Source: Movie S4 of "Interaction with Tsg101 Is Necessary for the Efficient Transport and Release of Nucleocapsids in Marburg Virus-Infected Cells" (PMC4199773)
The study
The authors infect cultured cells with recombinant Marburg viruses and use live imaging, electron microscopy and knockdown to ask what host proteins, including the ESCRT protein Tsg101 and the actin regulator IQGAP1, do in nucleocapsid transport and virus release.

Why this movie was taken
It images IQGAP1 and viral nucleocapsids together in living cells. Human hepatoma Huh-7 cells were infected with a recombinant virus that also encodes the nucleocapsid protein VP30 fused to RFP (red, labels nucleocapsids), then transfected with a plasmid for IQGAP1-YFP (green). Filming was at 24 h post infection. Single panel with both colours overlaid; the last frame shows red only, for a reason not stated. The white line was added by the authors to show where to look. The caption gives one frame every 2.34 s and 115.6 s in total, but the printed clock runs from 0 to 1 min 43.5 s. Scale bar 10 µm.

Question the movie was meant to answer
How do the IQGAP1 and nucleocapsid signals behave relative to each other over time, particularly along the white line?

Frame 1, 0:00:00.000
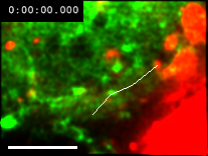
Marburg virus packages its RNA genome with NP, VP35, VP30, VP24 and L into rod-shaped nucleocapsids just under a micrometre long. Other work shows that these assemble in cytoplasmic inclusion bodies, then travel on actin to the plasma membrane, where VP40 drives budding. IQGAP1 is a host scaffold that binds actin filaments and links Cdc42 and Rac1 signalling to actin assembly, so it could help move or capture nucleocapsids. The movie tests whether it accompanies them in transit.

At 24 h this hepatoma cell is well into virus production. VP30-RFP fills several inclusions, some several micrometres across, clustered at one side of the cell, and smaller VP30 bodies lie scattered through the cytoplasm. The much larger saturated mass beside them is probably a neighbouring, heavily expressing cell. IQGAP1-YFP forms a cytoplasmic meshwork with bright patches and strands near the apparent cell margin.

A roughly 1 µm VP30 spot, plausibly a nucleocapsid, sits beside an inclusion at one end of the marked path, which runs about 12 µm through IQGAP1-containing cytoplasm. It shows no obvious IQGAP1 enrichment. Mixed signal elsewhere, as within inclusions, may be association, chance overlap or bleed-through. One frame cannot show movement.

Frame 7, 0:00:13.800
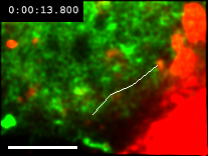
The candidate nucleocapsid has not started directed transport. Its VP30 spot stays at the start of the path throughout, ending only about 0.3 µm back toward the inclusions. Nucleocapsids moving in Marburg-infected cytoplasm average about 0.4 µm/s [PMC6923871], so a transported particle would have covered several micrometres by now; this one is probably still tethered or has not yet engaged productive actin assembly. IQGAP1 overlap with it comes and goes between frames, so stable recruitment isn't shown. Beside the far part of the path, a dim, elongated VP30 spot drifts about 1.5 µm the other way, toward the inclusions, too slowly to be the usual fast transport.

The inclusions change more: the larger one draws in its lobe facing the spot, and by 13.8 s the smaller one touches it. That would suit the liquid-like fusion described for viral inclusions, but they may only abut or overlap in depth.

IQGAP1 remodels within seconds, its patches shifting and splitting while loose strands near the apparent cell margin give way to a compact bar, probably reflecting turnover of cortical actin. This happens without the spot advancing.

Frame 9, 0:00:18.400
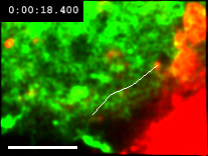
The candidate nucleocapsid is still waiting at the start of the path. Its VP30 spot shifts only about 0.4 µm away from the inclusions over 4.6 s, which undoes its earlier backward drift. That is the kind of confined jiggling expected of a particle that is tethered or caged in the actin network, not of one being propelled. It remains mostly VP30 signal, with no lasting IQGAP1 focus that would mark recruitment before departure. The dim VP30 spot beside the path keeps creeping inward, by roughly another half micrometre.

IQGAP1 signal rises sharply across nearly the whole cell between 16.1 and 18.4 s, including over the inclusions and the round VP30 body far from the path, while VP30 itself does not brighten. New synthesis cannot act that fast, and such uniform recruitment is unlikely, so a focus, exposure or display change is the simplest explanation, and the new overlap on inclusions is not evidence of binding. The thicker bar near the apparent margin is equally ambiguous. The smaller inclusion still touches the larger one without visibly rounding into it, so fusion remains unproven.

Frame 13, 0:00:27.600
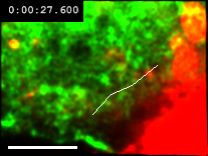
The candidate nucleocapsid has now left its holding site and begun directed transport. Its VP30 spot stays put until 20.7 s, then advances in every frame, covering about 1.6 µm along the marked path, away from the inclusions, by 27.6 s. Its speed is roughly 0.3 µm/s at first, then nearer 0.2, within the 0.1–0.5 µm/s reported for filovirus nucleocapsids [PMC6923871]. Pausing and then persistent motion suggests release from a tether or a start of productive actin assembly, though actin itself is unlabelled here. The spot carries no IQGAP1 focus; IQGAP1 around it is no higher than in the neighbouring cytoplasm, although a few molecules could escape detection.

Traffic also runs the other way. A second VP30 spot comes in from beyond the far end of the path, reaches that end at 20.7 s and moves about 2.5 µm inward by 27.6 s, so nearness to the margin does not commit a particle to exit. By 27.6 s another dim VP30 spot lies under 2 µm ahead of the candidate.

A nearly stationary VP30 body across the cell loses overlapping IQGAP1, then carries it mainly at one end. Such asymmetry is unlike simple bleed-through, but channel offset or chance contact could explain it. A field-wide VP30 rise at 20.7 s is an imaging change, not new assembly.

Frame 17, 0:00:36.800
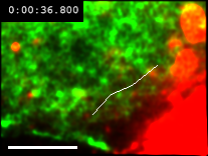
The candidate nucleocapsid has stalled. Its VP30 spot gains almost nothing by 29.9 s, slips back about 0.4 µm toward the inclusions by 34.5 s, then hovers there, so the "directed transport" I described is better called a short run of under 2 µm. The stall coincides with the dim VP30 spot ahead of it closing in and touching it by 29.9 s, so an encounter may have stopped it; lapsed force generation or an obstacle in the actin meshwork would also fit. The spot dims by 36.8 s, perhaps by tilting or leaving focus, and the IQGAP1 beside it doesn't form a lasting focus.

Meanwhile the inbound VP30 spot keeps going. It passes beside the path toward the inclusions at about 0.45 µm/s, covering some 4 µm in this interval, with at most a weak IQGAP1 excess on its trailing side. Actin-driven speed therefore does not require outward travel.

The nearly stationary VP30 body across the cell now has a large IQGAP1 patch abutting it, which remains against the same side through 36.8 s while changing shape. The round body shows no matching offset, which argues against simple channel misregistration, though a chance neighbour remains possible.

At the margin, IQGAP1 forms a thin strand several micrometres long, consistent with cortical actin reorganizing.

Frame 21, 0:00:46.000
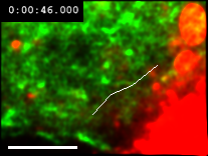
The candidate nucleocapsid stays parked, but a fainter VP30 spot now runs outward from beside it with IQGAP1. Its own dim spot remains within about 0.3 µm of where it stalled through 46.0 s. The fainter spot lies a little under 2 µm ahead at 39.1 s and advances about 1.7 µm along the path by 43.7 s, roughly 0.4 µm/s, which fits actin-driven nucleocapsid transport. IQGAP1 overlaps it and lies toward its rear, and at 46.0 s a thin IQGAP1 strand several micrometres long lies near this stretch. The spot is then too faint to follow with confidence. Short co-movement like this is the first sign along the path that IQGAP1 travels with VP30.

The inbound VP30 spot is last clear at 39.1 s, about 8 µm inward from the path's far end. Beside the path, the lower inclusion's lobe becomes a distinct VP30 body with overlapping IQGAP1 at 39.1 s. By 41.4 s the lobe is gone, the inclusion looks rounder, and a roughly 1 µm VP30 body sits 2–3 µm away, where it remains. The lobe may have budded off and moved, but that needs over 1 µm/s, faster than reported nucleocapsid transport, so a second body entering focus is equally plausible.

Across the cell, the IQGAP1 patch shifts off the nearly stationary body and little touches it by 46.0 s, suggesting transient contact or a chance neighbour.

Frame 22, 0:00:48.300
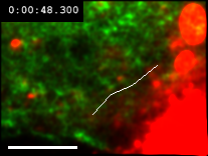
The candidate nucleocapsid is still not being propelled. Its faint VP30 signal stays near where it stalled and shows no IQGAP1 focus, so the run has not resumed.

IQGAP1 signal falls across nearly the whole cell in 2.3 s, and several compact interior patches disappear together. Turnover can dissolve individual patches this quickly, but a simultaneous loss is better explained by a focus, exposure or display change. Mixed signal over the lower inclusion also weakens, so its earlier overlap says little about binding. The bar near the apparent margin is fainter but still in place.

A VP30 spot about 1.5 µm to the side of the path's middle becomes bright and compact. A dim spot already sat there through the previous interval, so it probably came into better focus, although the faint particle that ran along the path could also have stopped there. It shows no IQGAP1 focus. The VP30 body beside the path shifts only about 0.4 µm. The round body loses the IQGAP1 patch near it, but the global dimming prevents reading that as dissociation.

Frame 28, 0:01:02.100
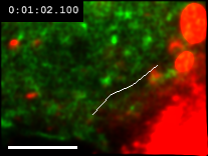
IQGAP1 concentrates at the edge of the smaller inclusion, giving the strongest association so far near the path. It overlaps the inclusion's lower part at 52.9 s, lies on the edge facing the path at 55.2 s, is a compact patch just outside by 57.5 s, stretches toward the path's start at 59.8 s, then fades. The cell's other IQGAP1 shows no matching rise, so a global display change can't explain it. It could be a brief local actin assembly site, though an IQGAP1 structure passing over the inclusion would look similar.

A VP30 body near the path's start brightens as the patch stretches toward it, gaining mixed signal on its near side by 62.1 s. It may be the stalled candidate returning to focus, with IQGAP1 behind it, but it doesn't advance, so propulsion isn't shown.

Near the path's far end, a faint VP30 spot with an adjoining IQGAP1 patch appears at 57.5 s. The VP30 then moves about 2 µm toward the cell margin by 62.1 s, roughly 0.45 µm/s, probably another outbound nucleocapsid, though IQGAP1 beside it is indistinct after the first frame.

The marginal IQGAP1 bar thins and disperses by 55.2 s. VP30 dims by about a third across the field at 50.6 s, one frame after IQGAP1 did, so this is an imaging change and not loss of virus protein. The two large inclusions remain separate, weakening the fusion reading.

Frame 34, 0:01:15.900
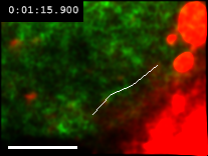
A nucleocapsid is now being propelled along the marked path with IQGAP1 behind it. A small VP30 spot separates from the body near the path's start by 1:04.4, trailed by IQGAP1. By 1:06.7 the IQGAP1 is a streak about 2 µm long, with the spot at its leading end, and by 1:15.9 the fainter spot has passed the path's last bend. It covers about 6 µm in 11.5 s, roughly 0.5 µm/s, within the reported actin-driven range. IQGAP1 nearer the inclusion fades as the streak advances, as expected if it sits on a continually disassembling actin tail; actin is unlabelled, so that remains inference.

The VP30 body near the start stays behind and fades. I therefore misread that stalled body as the likely transported particle; the mixed signal on its near side at 62.1 s was probably this nucleocapsid.

The smaller inclusion extends a VP30 bridge to the larger one by 1:13.6, then rounds away by 1:15.9, suggesting deformable, perhaps liquid-like material without completed fusion.

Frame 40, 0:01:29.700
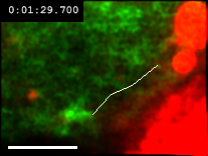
The nucleocapsid completes the marked path with IQGAP1 still behind it, then continues beneath the cell margin. Its VP30 spot reaches the end of the path by 1:20.5, about 2.5 µm in 4.6 s, so its speed holds near 0.5 µm/s, with IQGAP1 immediately behind. By 1:22.8 the two signals partly overlap just beyond the path, and by 1:29.7 IQGAP1 forms a bright head with a streak trailing back to the path's end. In VP30 alone the spot can be followed in every frame to the far side of that head, about 4 µm past the path's end, at nearly unchanged average speed and on a course turned more parallel to the margin. This rear-weighted association fits IQGAP1 on an actin tail. IQGAP1 already present here contributes to the patch, and a field-wide IQGAP1 rise of about half at 1:20.5, which is an imaging change, makes it look stronger; budding is not visible.

The small VP30 body beside the larger inclusion dims into a ring and then a haze. The round VP30 body across the cell also fades into a faint ring. Two distant bodies doing this together suggests a change in focus or cell height more than dissolution. The two large inclusions touch again but keep separate outlines, so fusion remains incomplete.

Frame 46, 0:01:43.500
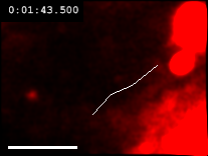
The IQGAP1 left by the run disassembles as the nucleocapsid slows and fades from view. The VP30 spot is still distinct at 1:32.0, about 5 µm past the path's end and ahead of the IQGAP1 patch, having advanced less than 1 µm in 2.3 s. A diffuse VP30 trace lies slightly farther on, nearer the apparent margin, until about 1:38.9, too weak to track. It may have left focus; release is not shown. The IQGAP1 streak reaching back to the path's end breaks up by 1:32.0, the remaining patch becomes a branched cluster slightly nearer the margin by 1:34.3, then spreads into a haze by 1:41.2. Dispersal within about ten seconds, oldest part first, suits a transient actin tail, but IQGAP1 turning over in the cortical meshwork would also fit.

The smaller inclusion shifts slightly toward the path, and its contact with the larger one broadens from 1:36.6, but a notched outline persists, so fusion is still unproven. The nearly stationary VP30 body across the cell stays in place, while the round body disappears into haze, probably out of focus. At 1:43.5 only VP30 is displayed, so IQGAP1's absence there is not biological.

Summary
Marburg nucleocapsids assemble in inclusions and, other work shows, travel on actin to budding sites. IQGAP1, an actin-binding scaffold, could act in that transport. In this cell, large VP30-rich inclusions persist at one side while the IQGAP1 meshwork remodels within seconds. A VP30 body near the path's start waits until 20.7 s, advances about 1.6 µm by 27.6 s without an IQGAP1 focus, meets another VP30 spot, then slips back about 0.4 µm and stalls. Meanwhile a second spot moves some 8 µm inward beside the path from 20.7 to 39.1 s, and a fainter one runs outward with IQGAP1 from 39.1 to 43.7 s. IQGAP1 gathers at the smaller inclusion's edge from 52.9 to 57.5 s and stretches toward the path. By 1:04.4 a small VP30 spot, probably a nucleocapsid, leaves with IQGAP1 behind it. It travels at roughly 0.5 µm/s, reaches the path's end by 1:20.5 and is about 5 µm beyond it at 1:32.0, slowing. The IQGAP1 patch and streak it leaves disperse by 1:41.2. Neither release nor actin is visible.

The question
Mostly answered for one run. Along the line, IQGAP1 trails a moving VP30 spot instead of coating it evenly. Averaged over the run, its excess peaks about 1 µm behind the spot, extends to roughly 2.5 µm and is almost absent ahead. The signal fades nearer the inclusion as the pair advances, consistent with a transient actin tail. Later work likewise reports IQGAP1 contrails at the rear of moving nucleocapsids [PMC12886712]. The exact gap depends on how the channels were paired: a one-frame offset shifts it by about 1 µm. Field-wide brightness changes appear in IQGAP1 one frame before VP30, which, if they share a cause, means IQGAP1 was recorded later and the true gap is larger, not smaller. The link is not universal. The 20.7–27.6 s run shows no IQGAP1 focus, the inward-moving spot only a weak rear excess, and the shorter outbound runs at 39.1–43.7 s and 57.5–62.1 s less certain IQGAP1. This shows co-movement, not binding or a need for IQGAP1. The last frame adds nothing about IQGAP1.

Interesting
First, IQGAP1 concentrates at the smaller inclusion's edge seconds before the long run. This could mark a launch site where actin assembly begins. Confidence is low to moderate, because it happened once and a passing structure could look similar. Faster volumetric imaging with an actin probe, over many departures, would test it.

Second, the run without visible IQGAP1 was short, slow and partly reversed, whereas the strongly IQGAP1-trailed run persisted for over 15 µm. IQGAP1 might stabilise propulsion; in later knockout work actin tails still formed without IQGAPs, but nucleocapsids covered ground less efficiently [PMC12886712]. An encounter with another particle could equally explain the short run, and an inward spot kept similar speed with little visible IQGAP1. Confidence is low. Tracking many particles by IQGAP1 level, with and without knockdown, would test it.

Third, the large inclusions deform, form a bridge by 1:13.6, separate and touch again without visibly fusing. They may be viscous condensates, or fusion may be hindered at their surfaces. I am confident of the contact changes, less so of the material state. Photobleaching recovery and volumetric imaging of contacts would test it.

